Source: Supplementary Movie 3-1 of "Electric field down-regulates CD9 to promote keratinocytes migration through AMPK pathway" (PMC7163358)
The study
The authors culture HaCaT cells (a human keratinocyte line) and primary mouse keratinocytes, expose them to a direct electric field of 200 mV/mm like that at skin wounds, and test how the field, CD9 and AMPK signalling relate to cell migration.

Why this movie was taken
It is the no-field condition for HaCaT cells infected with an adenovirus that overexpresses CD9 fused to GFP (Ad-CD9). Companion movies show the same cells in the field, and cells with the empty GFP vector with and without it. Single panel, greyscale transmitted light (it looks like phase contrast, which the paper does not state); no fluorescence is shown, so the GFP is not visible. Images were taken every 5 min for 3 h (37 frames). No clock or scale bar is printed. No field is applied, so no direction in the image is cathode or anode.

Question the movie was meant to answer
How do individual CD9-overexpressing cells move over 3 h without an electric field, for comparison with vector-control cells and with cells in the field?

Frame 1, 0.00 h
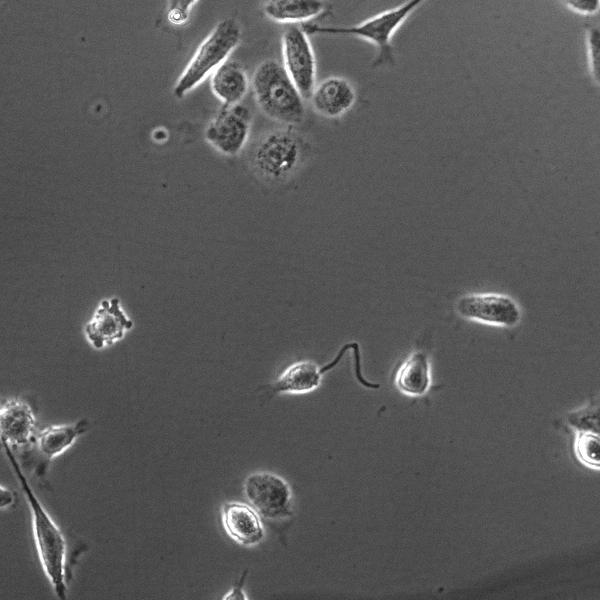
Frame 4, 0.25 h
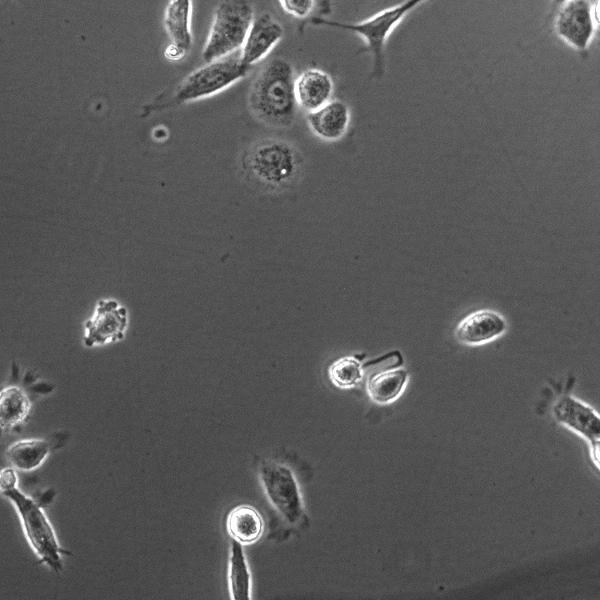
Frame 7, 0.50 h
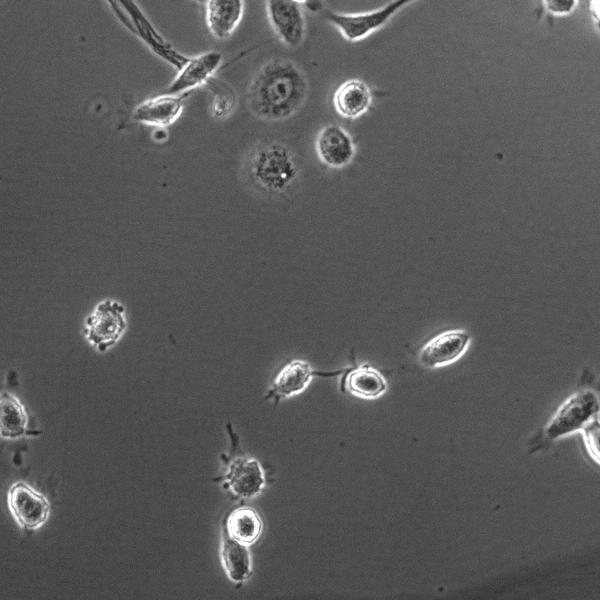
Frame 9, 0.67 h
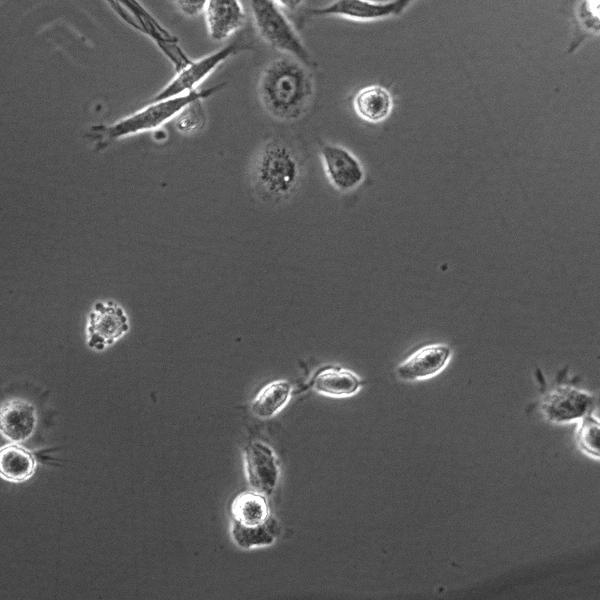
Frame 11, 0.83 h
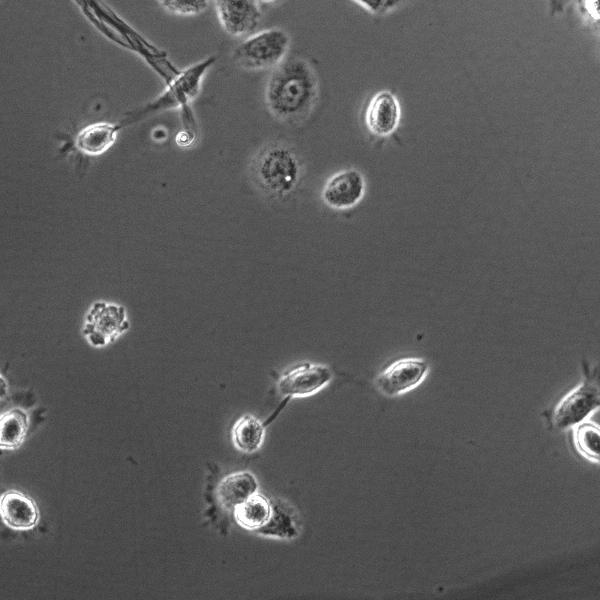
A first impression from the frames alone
One dark, flexible strand is passed between cells and may still be present at the end. Seen: a kinked strand of even width folds, pulls straight between the two central cells, is released by one, and then links other cluster cells. Its length stays roughly the same from frame 1 through frames 17 and 22. My notes lost it near frame 34, but in frames 35–37 short dark links again run from the topmost cluster cell to the spiky cell and on to the lowest cell, and a short, thick rod lies beside the spiky cell. The strand may therefore have been hidden against the cells rather than lost. Inference: a preformed flexible object that cells grip, bend and let go. A stretching nanotube or retraction fibre should thin or change length. It could be an inert fibre, a cell remnant or a matrix strand. It couples cells mechanically, whatever it is made of.

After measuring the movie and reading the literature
One cell keeps a long strand; neighbours touch it
In one movie, a single kinked dark strand stays in contact with one tracked skin cell in 32 of 33 frames (about 2.7 hours) while its other end meets different neighbours in turn, so it is not clearly passed from cell to cell; whether it is that cell's own outgrowth or a loose fibre stuck to it cannot be settled.

What decides this case could not be tested: the movie has one transmitted-light channel, so neither the strand's material nor its continuity with a cell can be seen. It is also one strand in one movie.

Near the centre of this no-field movie of Ad-CD9 HaCaT cells, a dark strand leaves the pole of one cell, L, makes a sharp kink and ends freely (frames 1-2). It is real: it bends, lifts partly out of focus and moves with the cells, and no frames are repeated.

Its size looks roughly stable up to frame 26. Six frames that I chose as most complete give 88-101 px; adding three lower ones gives a mean of 90.6 px, SD 7.3. Hidden ends make these lower bounds, and later visible parts are only 27-50 px, so late shortening is not excluded. Width is 3.0-3.5 px on clean spans and 2.0-2.8 px on obscured ones. As two cells part in frames 10-17, visible length grows from 22 to 98 px without thinning. That fits a fibre, but equally a process fed from hidden length.

Passing between cells is not confirmed. By eye, one end meets L in 32 of frames 1-33 (frame 18 is hidden). The far end is first free, then at the right-hand cell, then at upper cluster cells, then over a spread cell. The track is weakest at frames 18-19, where the chosen match totals 58 px against 101 px for the next. Frame 19 also shows a thicker rod on another cell; one strand including both would need at least 148 px. The links in frames 35-37 cannot be told from ordinary spikes.

I favour, narrowly, a stiff process of L (about 45%) over an inert fibre or remnant stuck to it (about 40%). Against a process are the lasting free, kinked end, a stub continuing the strand's line beyond L in frame 22, and the bundle of filaments hauled about in the same field. Gripping is inferred from bending and straightening.

None of 5 companion movies showed such a strand in sampled frames, but only movie 1-1 is comparable. No link to CD9 can be drawn. Figures 1, 3, S1 and S2 and the text examined do not mention the strand. The nearest opened paper shows CD9 promoting thin nanotubes; others show CD82 causing long tails and stiff epithelial nanotubes. What is left is one unidentified example of a familiar kind of object.

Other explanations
(1) Inert fibre, matrix strand or dead-cell remnant adhering to L, about 40%. For: free end, kink, near-constant arm (51, 53 px), paying out without thinning, the stub beyond L in frame 22, and a bundle of wavy filaments hauled about in the same field. Against: never seen away from L in frames 1-33. 
(2) Tunnelling nanotube or membrane bridge, about 7%. For: CD9 overexpression raises TNT-connected cells (PMC11383530). Against: free end, kink, and thickness (3 px is roughly 1.5 micrometres on my unscaled estimate; optics broaden it). 
(3) Division-bridge remnant, about 5%. For: one owner, free end, knob-like kink. Against: no division seen, very long. 
(4) Growing microbial filament, about 2%. Short dark rods appear late in movies 1-2 and 2-1, but the near-complete length does not rise. 
(5) Several short-lived processes mistaken for one, about 1% for frames 1-17 but more likely across frames 19-20 and 34-37. 
Not an imaging artefact: no repeated frames. Lack of thinning does not exclude a cell process, since tethers fed from a reservoir also keep their width (established knowledge).

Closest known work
Nearest opened: PMC11383530 (passages). CD9 overexpression raises TNT-connected SH-SY5Y cells, and CD9 antibody lengthens TNT duration from about 11 to more than 22 min. Same: CD9 and cell links. Differs: isolated tubes average 69 nm; here a thick strand with a free end. 
PMC3522597 (opened, passages): the tetraspanin CD82 gives Du145 cells very long extensions and poor tail retraction. Same: motility-inhibiting tetraspanin, long tails. Differs: CD82, other cells, no neighbour contact with a tail in the passages read. 
PMC9806176 (opened, passages): normal urothelial nanotubes average 105 micrometres long and 0.44 micrometres thick, hover, and resist bending. Differs: joined at both ends. 
PMC5668372 (abstract only): platelets pull and kink fibrin fibres. PMC7994562 (abstract only): midbody remnants kept by one daughter or engulfed by non-sisters. 
Left as new: only one example of a strand staying with one cell while its other end meets several neighbours in turn.

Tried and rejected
Hand-over between owners: not the best reading, as L keeps contact in 32 of 33 frames, given the frame 18-19 match. Rod and arc of frame 19 as one strand: needs at least 148 px. Persistence into frames 35-37: cannot be shown. Stretching in frames 10-17: no thinning, but this does not separate fibre from process. Growing microbe: near-complete length does not rise. Repeated frames: none. Automatic traces of frames 4, 17 and the frame 19 arc ran round cell edges and were discarded. A cross-movie strand count was not attempted, because optics and density differ.

